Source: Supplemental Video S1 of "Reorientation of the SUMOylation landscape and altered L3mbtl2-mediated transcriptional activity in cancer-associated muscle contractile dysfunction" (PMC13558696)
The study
The authors work with cultured mouse C2C12 muscle cells, differentiated into myotubes, as a model of the muscle wasting that accompanies cancer. They study protein modification by SUMO and ask what the chromatin protein L3mbtl2 does in muscle cells.

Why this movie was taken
It is part of a contractility test of myotubes treated with siRNA. Left panel: control siRNA. Right panel: siRNA against L3mbtl2. siRNA was added on day 2 of differentiation; myotubes are normally used around day 5. Myotubes on glass coverslips, in differentiation medium at 37 °C, are paced by electric field pulses at 1 Hz, 40 V, 4 ms each. They were filmed on an Olympus IX51 microscope with a high-speed camera. No fluorescent marker is described for this assay, so the green is probably only display colour. The legend says 15 frames/s for 15 s, played at 15 frames/s; this file has only 30 frames, so its real time span is uncertain. Scale bars 50 µm.

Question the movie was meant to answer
Do the myotubes in each panel move in response to electrical pacing, and does the movement differ between the two treatments?

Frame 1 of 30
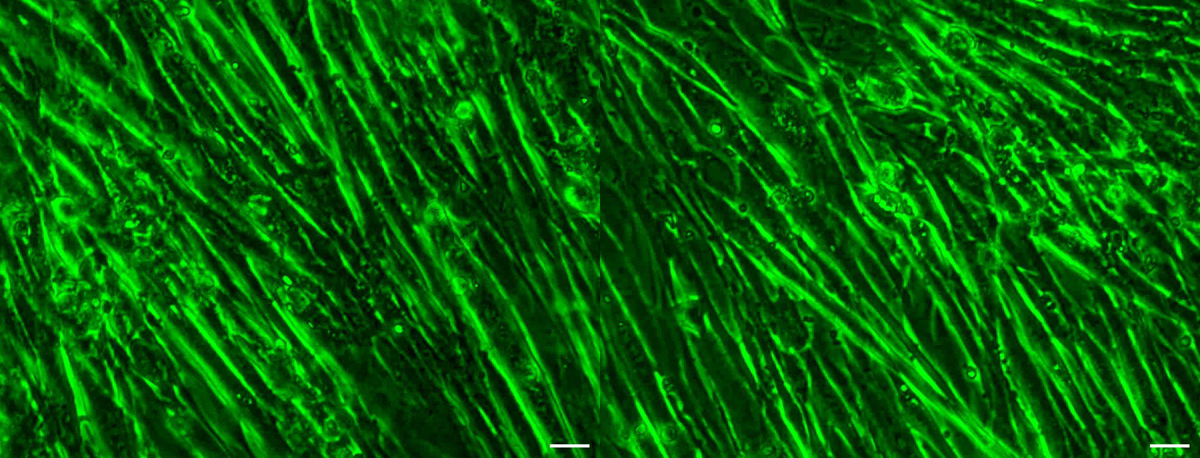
Both cultures are sheets of C2C12 myotubes, long multinucleated cells made when myoblasts align and fuse. In working myotubes, a field pulse depolarises the membrane, voltage sensors in it trigger ryanodine receptors to release calcium from the sarcoplasmic reticulum, and calcium binding to troponin lets myosin pull on actin. SERCA pumps then take the calcium back up and the cell relaxes, so 1 Hz pacing should give about one twitch per second wherever this chain is complete. L3mbtl2 is a chromatin protein, so its knockdown would probably act indirectly, through expression of genes for maturation, excitation or the contractile apparatus; the movie tests only the final output, shortening.

Myotubes have formed under both treatments: control and L3mbtl2-siRNA cells lie in dense, roughly parallel bundles, so knockdown from day 2 has not prevented elongation and alignment. In the knockdown close-up, slender cells converge into thicker ones, which could be fusion or simple overlap. Small round refractile bodies and granular clusters among the myotubes in both panels are probably unfused or dying cells and debris. Contrast here comes from cell edges and thickness, so sarcomeres and calcium cannot be judged, and one still frame cannot tell rest from contraction.

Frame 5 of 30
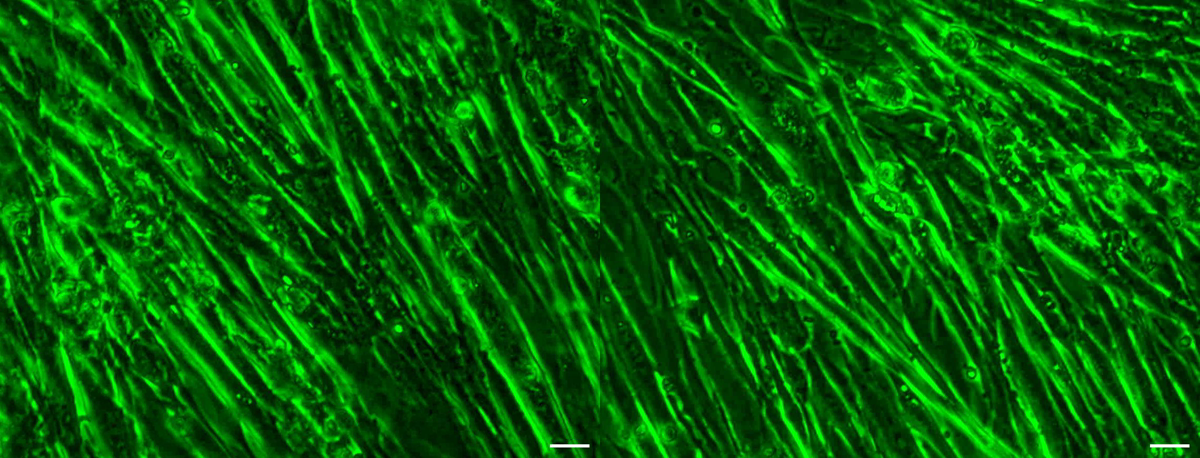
Control myotubes twitch: at frame 3 separate groups of them shorten in the same frame, and by frame 4 most of the displacement has been undone. The clearest is a bundle beside a ring-shaped rounded cell, where cell material slides along the myotube axis from both sides toward a common point. About 3 µm of length is lost over a stretch of roughly 80 µm, as expected when myosin pulls on actin. Granular bodies lying on other myotubes are tugged along, while several neighbouring bundles stay still, so responsiveness varies from cell to cell. Moving together at a distance fits a field pulse, which reaches all the cells at once, and the rapid return fits relaxation as calcium is pumped back.

The L3mbtl2-knockdown sheet stays still at frames 3 and 4. At frame 5 a granular patch and a few myotubes shift by about 0.5–1.4 µm, much less than the control cells. One small shift could be a weak contraction or passive tugging, and it needs to recur before pacing can be credited.

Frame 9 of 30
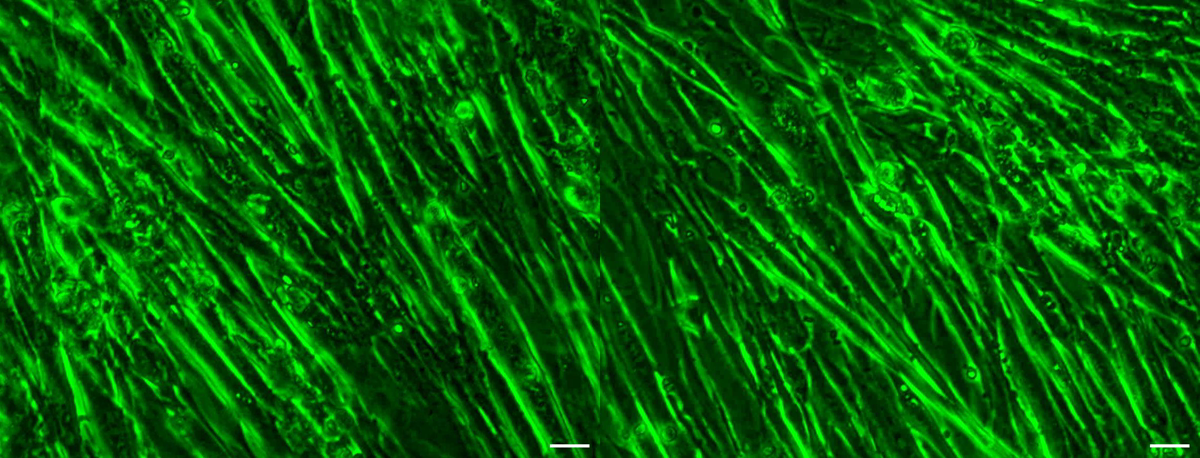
The control myotubes contract again at frame 9, six frames after their first twitch. The same groups of cells move along the same axes by nearly the same amount, up to nearly 3 µm in the bundle beside the ring-shaped rounded cell, after lying quiet in frames 6 to 8. A repeat this faithful means each stimulus restarts the same cycle of calcium release, crossbridge pulling and relaxation. The silent bundles between them stay silent, so those cells probably lack enough excitability or sarcomere maturity, or are too firmly held to shorten.

If each twitch follows one 1 Hz pulse, six frames make one second and each frame covers about 0.17 s. At 15 frames/s the rhythm would be 2.5 Hz, which does not fit the pacing. In the L3mbtl2-knockdown sheet, a few myotubes that shifted at frame 5 move back at frame 6, and the granular patch stays displaced. No new movement appears there by frame 9.

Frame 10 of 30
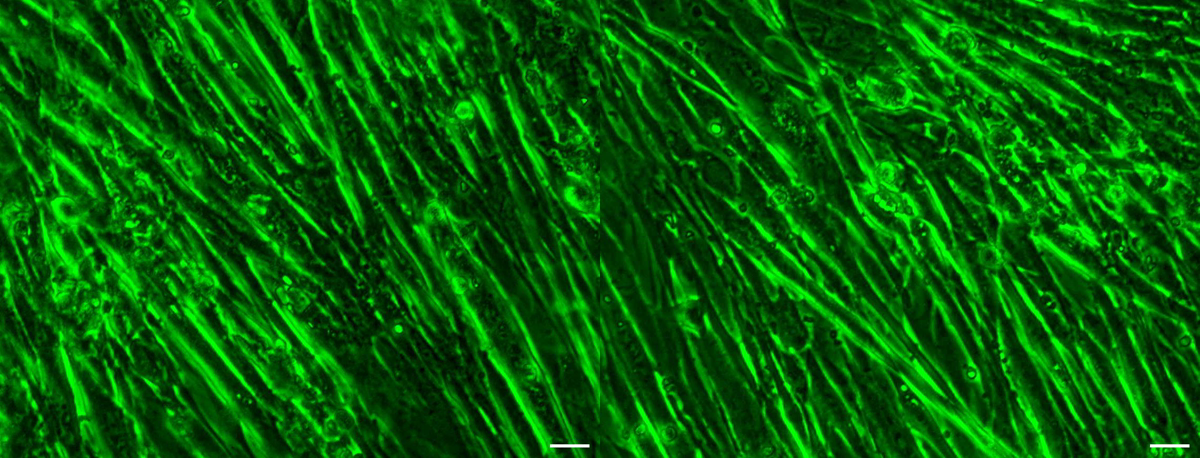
The control myotubes relax in this single step. The groups that shortened at frame 9 slide back along their own axes, and the bundle beside the ring-shaped rounded cell is already close to its resting position. On the pacing-based timing of about 0.17 s per frame, most of the shortening is reversed within roughly that time. That speed fits calcium leaving troponin and returning to the sarcoplasmic reticulum, with attached neighbours and stretched elastic elements helping to pull the cells back to length.

The L3mbtl2-knockdown sheet makes no comparable movement. Its granular patch remains slightly displaced from where it began, while the myotube fork and nearby bundles keep their spacing. A lasting offset of under a micrometre in loosely attached material is weak evidence about contraction.

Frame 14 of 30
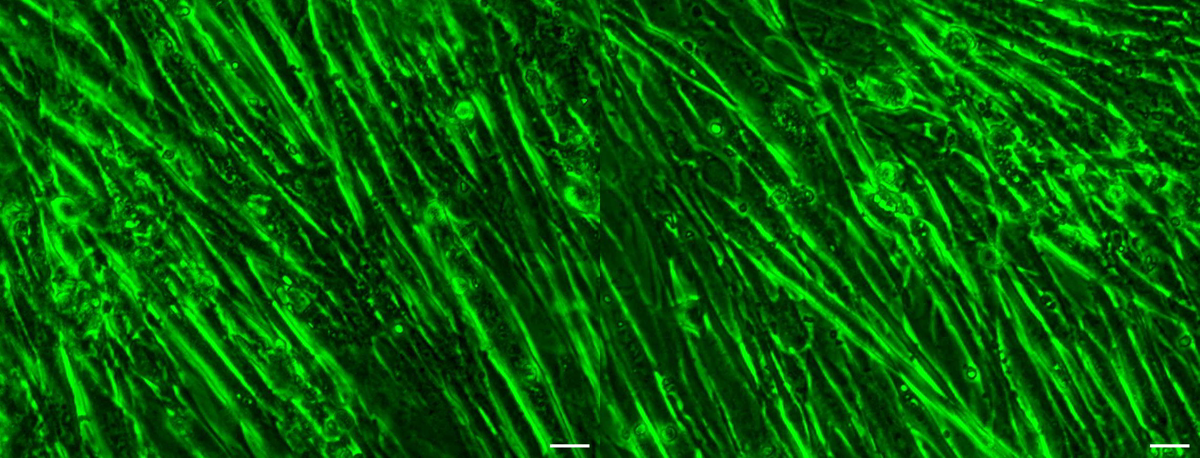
The control myotubes rest between twitches. The groups that shortened earlier stay at their relaxed length, with no drift along their axes, so calcium is low enough to keep most myosin off actin and there is no sign of contracture building up between pulses.

The granular patch in the L3mbtl2-knockdown sheet slides back toward its first position over frames 13 and 14, by well under a micrometre. This is slower than the control relaxation and could be elastic recoil of loosely attached cells as much as muscle relaxation. The images at frames 10 to 12 are practically identical in both panels, so a weak movement around frame 11, six frames after the knockdown shift at frame 5, would have been missed. The quiet interval therefore does not show whether the knockdown cells follow the pacing.

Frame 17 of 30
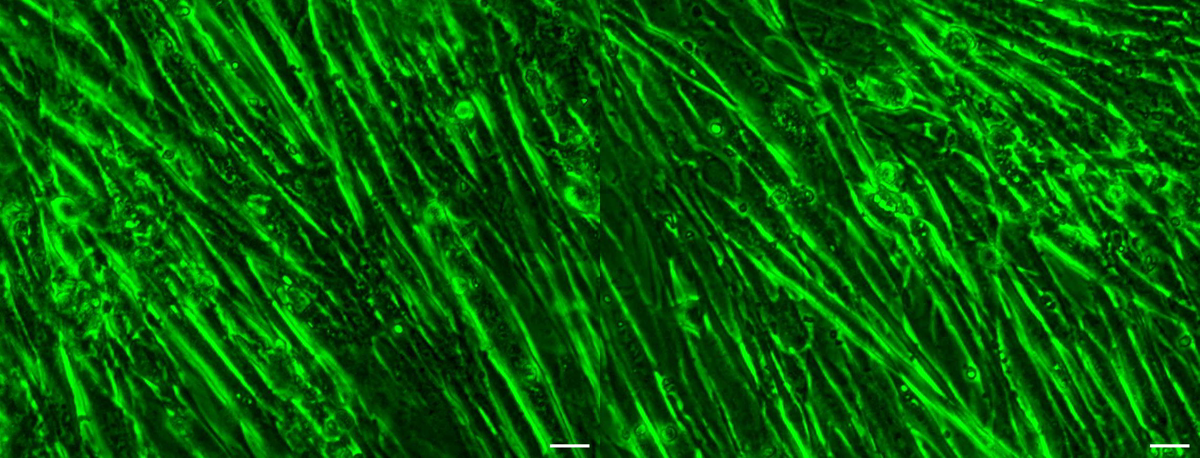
The control myotubes twitch for a third time at frame 15, again six frames after the last, so they are following a regular stimulus one for one. The same groups move along the same axes. The strongest bundle is still largely shortened at frame 16 and has mostly let go by frame 17, a slower return than after the first two twitches. Slightly longer calcium clearance would do this, but so would a small shift in when the frames fell relative to the pulse.

The L3mbtl2-knockdown sheet answers at frame 17. The granular patch shifts in the same direction as at frame 5, and several slender myotubes move by about half a micrometre to 1 µm. The twelve-frame gap is two pacing intervals. Recurrence of the same pattern makes a weak paced contraction of a few knockdown cells, dragging neighbours, more likely than chance drift. Most knockdown myotubes, including the fork, do not move measurably. The panels were filmed separately, so their two-frame offset says nothing about delay.

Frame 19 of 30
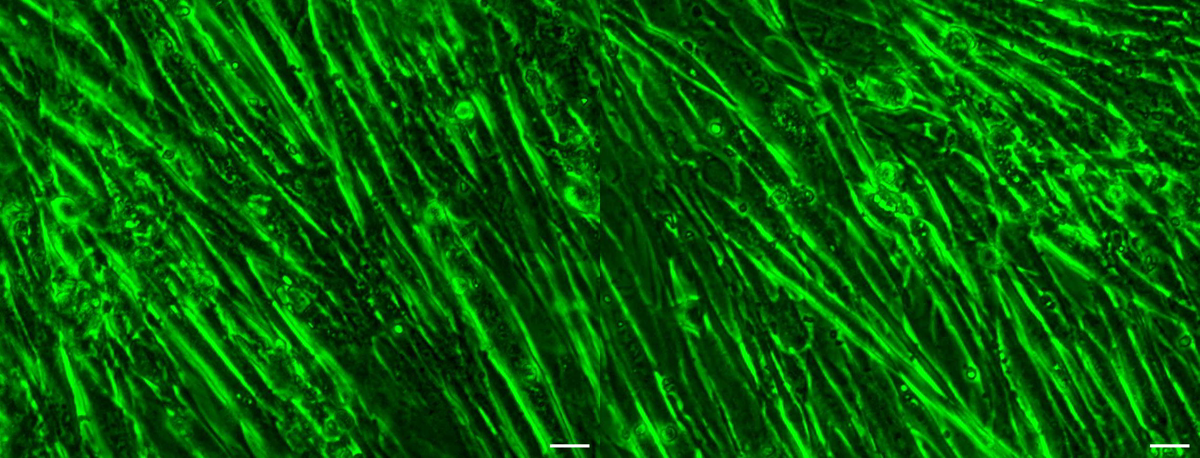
Both cultures relax. In the control sheet the last of the third twitch fades and the myotubes settle close to resting length. In the L3mbtl2-knockdown sheet, the slender myotubes and granular patch that shifted at frame 17 move back the opposite way at frame 18, and the remaining offset shrinks at frame 19.

A shift followed at once by its reverse is what a brief contraction should leave, and slow drift of the culture would not reverse. The knockdown cells that take part therefore probably still release calcium, form crossbridges and relax. Their excursion is about 1 µm or less, against up to about 3 µm in the control bundle, and far fewer cells are involved. Lower force, less calcium, fewer sarcomeres or stiffer attachment would each look like this. The oval cell, the fork and the round bodies on nearby myotubes keep their spacing.

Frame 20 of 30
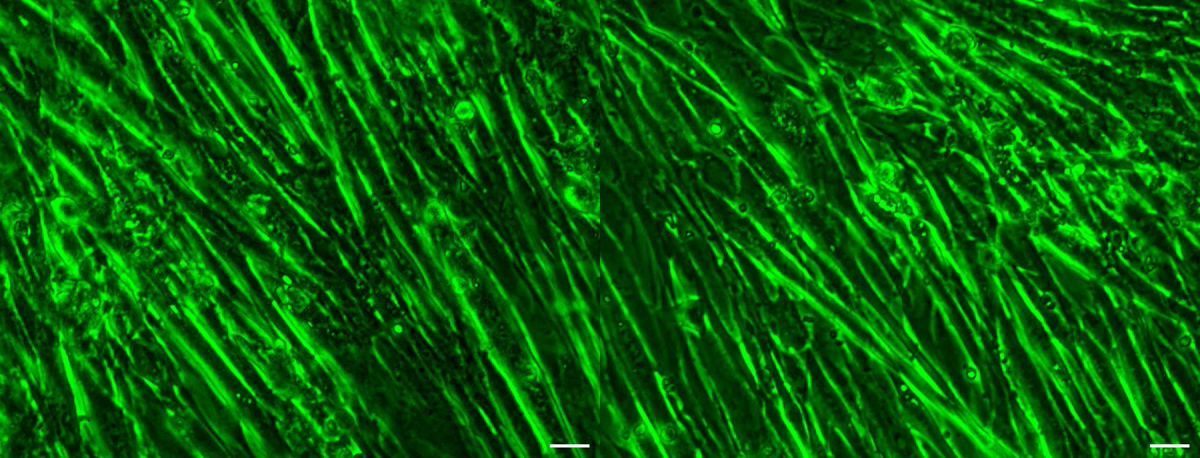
The control myotubes contract again in this single step. The bundle beside the ring-shaped rounded cell shortens along its axis by nearly its usual amount, while other groups move less than in earlier twitches, so the overall response is somewhat smaller. It comes five frames after the previous twitch where the rhythm had been six, most likely a small irregularity in the frames of this file rather than an extra beat. The smaller movement of some groups may mean that the frame caught the cells while still shortening, or that fewer of them responded.

The L3mbtl2-knockdown myotubes make no contraction in this step. The fork where two slender myotubes meet a thicker one, the oval cell beside it and the round bodies along neighbouring myotubes hold their spacing. The sheet is intact and attached, so gross cell loss does not explain its weaker movement.

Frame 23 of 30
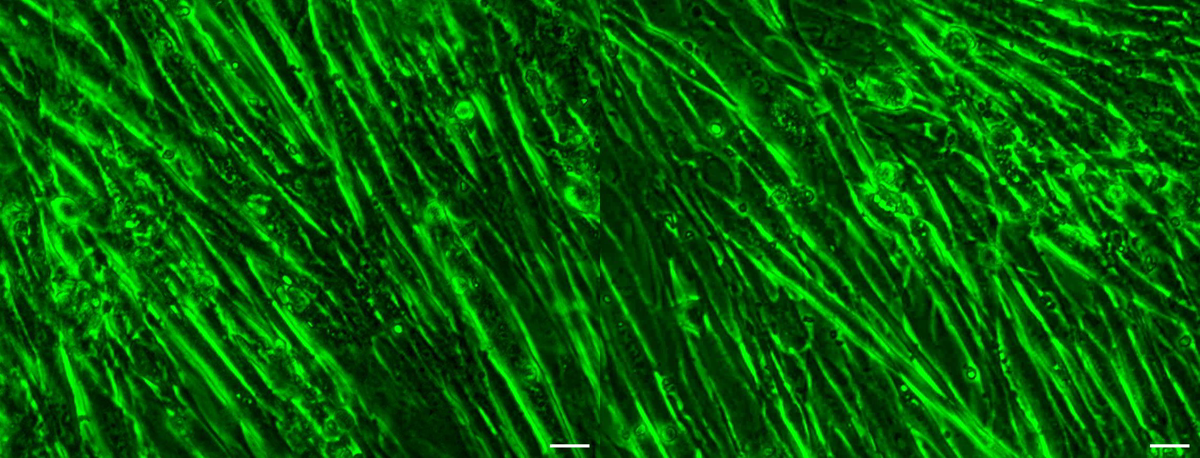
The L3mbtl2-knockdown sheet makes another small paced movement at frame 23, six frames after the one at frame 17. The granular patch, a few slender myotubes and a bundle of longer ones shift again in the same directions, by up to about 0.8 µm. Repeating place, direction and interval points to a small group of myotubes that still couple excitation to contraction, tugging the cells attached to them. Most of the sheet remains still. Blur spreading over the fork comes from an out-of-focus body drifting above the cells, so it does not report contraction.

The control myotubes stay shortened through frame 22 and let go at frame 23, but their image is essentially repeated from frame 20 to frame 22. The apparent hold is therefore not a sustained contraction, and the true length of this twitch cannot be read.

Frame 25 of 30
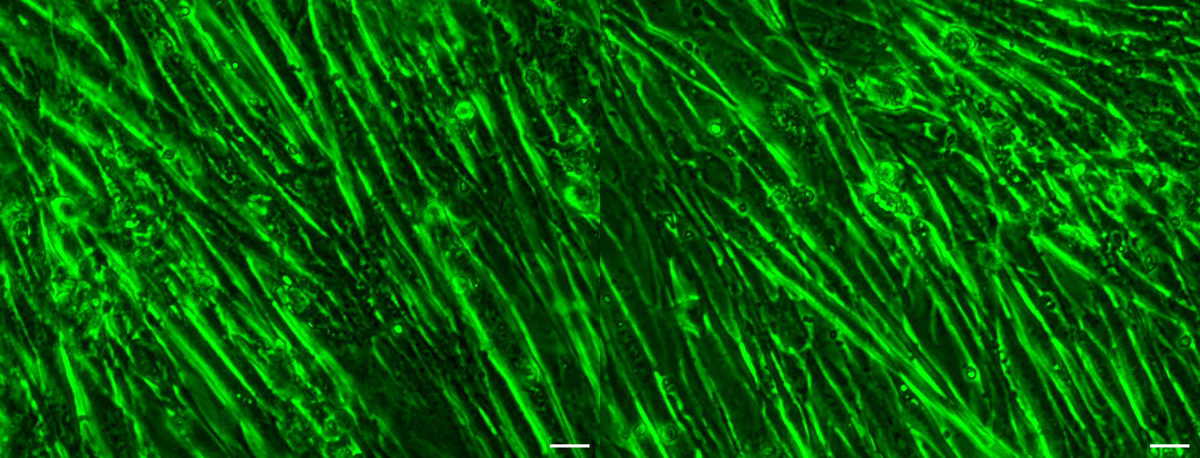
Both cultures return toward rest. In the L3mbtl2-knockdown sheet, the patch and slender myotubes that moved at frame 23 slide back at frame 24 and are nearly still by frame 25, so this small movement also has the shorten-then-relax course of a twitch. The control groups lose the last of their shortening at frame 24 and then lie quiet.

Relaxation in both sheets is therefore largely complete within about two frames, roughly a third of a second if the rhythm is locked to 1 Hz. Calcium reuptake and elastic recoil seem adequate in the few knockdown cells that respond. What sets the knockdown sheet apart is how few of its cells move and how little. The fork looks hazier and brighter only because the drifting out-of-focus body lies over it; its arms do not draw together.

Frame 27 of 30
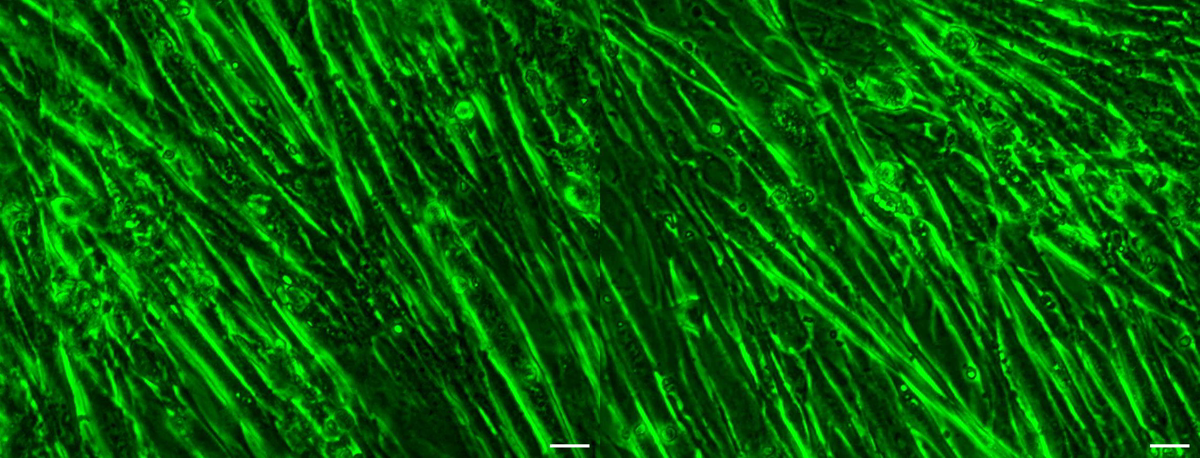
The control myotubes twitch for the fifth time at frame 27, twelve frames after the one at frame 15 and with one twitch in between, which keeps the six-frame rhythm on average. The bundle beside the ring-shaped rounded cell shortens as strongly as at the start, and the other groups again move in the same frame. Over this stretch the control cells show no fatigue and no dropped beat, so excitation, calcium release and refilling of the store keep up with the pacing.

The L3mbtl2-knockdown myotubes stay still in these two frames. Their own small movements have come at a different point in the cycle, so this stillness is rest between responses. The oval cell and paired round bodies keep their spacing.

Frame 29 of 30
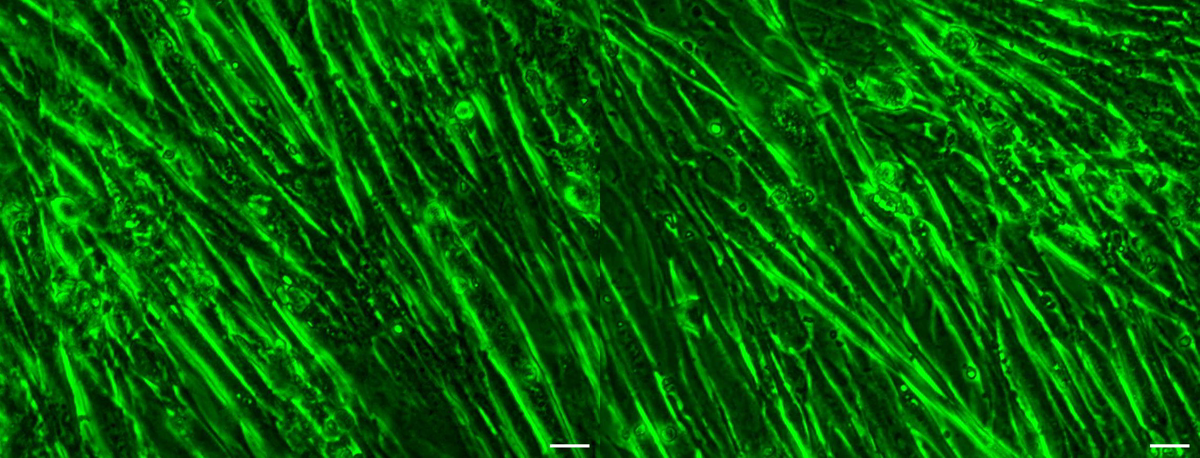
The control myotubes relax after their fifth twitch, giving back most of the shortening at frame 28 and a little more at frame 29. Some groups keep a small remainder.

The L3mbtl2-knockdown sheet shows its faintest movement at frame 29. The granular patch and a few slender myotubes shift in the same pattern as before, six frames after frame 23, but by only about a third of the movement seen at frame 5. The repeated interval supports a weak response locked to the same 1 Hz rhythm as the controls. The smaller size could mean weakening, or a frame that caught the cells before their peak. The haze near the fork again belongs to the out-of-focus body drifting over it, and the fork's arms neither converge nor thicken.

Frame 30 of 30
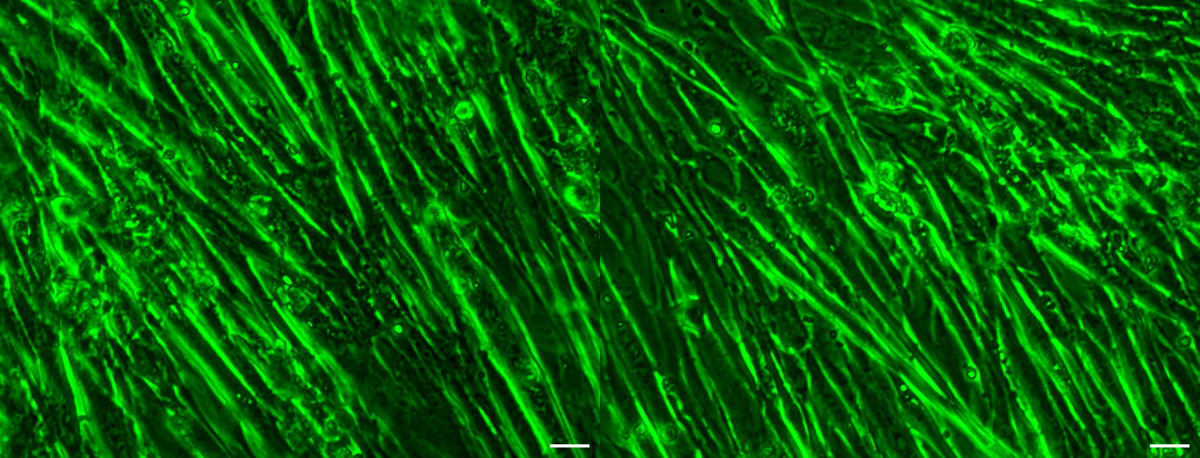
Both cultures move back toward rest in the last step. In the L3mbtl2-knockdown sheet, the patch and slender myotubes that shifted at frame 29 return the other way. The fork has sharpened because the drifting body has moved off it, and the fork itself has not contracted. Some control groups lose the remaining shortening from their last twitch.

By the end, control myotubes have twitched five times, about every six frames, with shortening up to about 3 µm and around a third of the field moving. The knockdown sheet has shown four small movements at the same spacing, up to about 1.4 µm, with about a tenth of the field moving at most of them. If the rhythm follows 1 Hz pacing, the file spans about 5 s. Knockdown is thus associated with a much weaker and sparser response in these fields. The movie does not show whether excitation, calcium release, sarcomere content or attachment is limiting; calcium or force recordings could tell.

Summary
C2C12 myotubes convert a field pulse into shortening through excitation–contraction coupling. Membrane depolarisation releases calcium from the sarcoplasmic reticulum, calcium lets myosin pull on actin, and reuptake relaxes the cell. Knockdown of the chromatin protein L3mbtl2 would probably act on this chain indirectly, through gene expression.

Control myotubes twitch at frames 3, 9, 15, 20 and 27. The same groups of cells move together along their axes each time, by up to about 3 µm, and relax mostly within one to two frames. About a third of the field moves, and the bundles between stay still. Between twitches the cells return close to resting length, with no contracture and no dropped beat. In the L3mbtl2-knockdown sheet, a granular patch and a few slender myotubes shift by about 0.5–1.4 µm at frames 5, 17 and 23 and more faintly at 29, then move back. The rest of the sheet, including the myotube fork, is still. Both panels share a six-frame spacing. If that is the 1 Hz pacing, each frame covers about 0.17 s and the file about 5 s; at 15 frames/s it would be 2.5 Hz.

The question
Control myotubes respond to pacing and the knockdown sheet responds much less. The control response repeats in place, direction and rhythm, which is what one twitch per pulse should do. The knockdown movements also repeat in place and direction at multiples of six frames, but they are roughly half the size or less and involve about a tenth of the measured field. A few knockdown cells therefore probably still contract, while most show no resolvable movement. A line drawn along most knockdown myotubes would show no periodic shift. Limits: this is one field per treatment. Images repeat at frames 10–12 in both panels, hiding any knockdown response near frame 11, and at frames 20–22 in the control. Movements below about 0.3 µm could escape detection, and nearly isometric tension would not be seen. Many fields and a second siRNA are needed before attributing the difference to L3mbtl2. Elsewhere, about 80% of C2C12 myotubes contracted under 1 Hz pulses (PMC3534077), so even these controls respond only in part.

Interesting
1. The remaining knockdown movements keep the pacing rhythm and relax. Incomplete knockdown in some cells, or weaker contraction in all of them with only the strongest visible, could explain this; some of the shift is probably passive tugging. I am fairly confident of the rhythm, less of the cause. Calcium imaging with L3mbtl2 staining in the same cells would separate excitation and calcium failure from weak force.

2. L3mbtl2-knockdown cells still form long, aligned myotubes, and slender cells meet a thicker one in a fork that neither moves nor changes. Elongation may thus be spared while contraction is reduced, which would point to later maturation. Myosin heavy chain and alpha-actinin staining, fusion index and sarcomere counts would test this. Whether the fork is fusion, branching or overlap needs two cytoplasmic labels.

3. Rounded cells and granular clusters lie among myotubes in both sheets and are dragged by contracting neighbours. They may be unfused reserve cells, dying cells or debris. Pax7, myogenin, cleaved caspase-3 and viability staining across many fields would distinguish these and test whether knockdown changes survival or fusion.

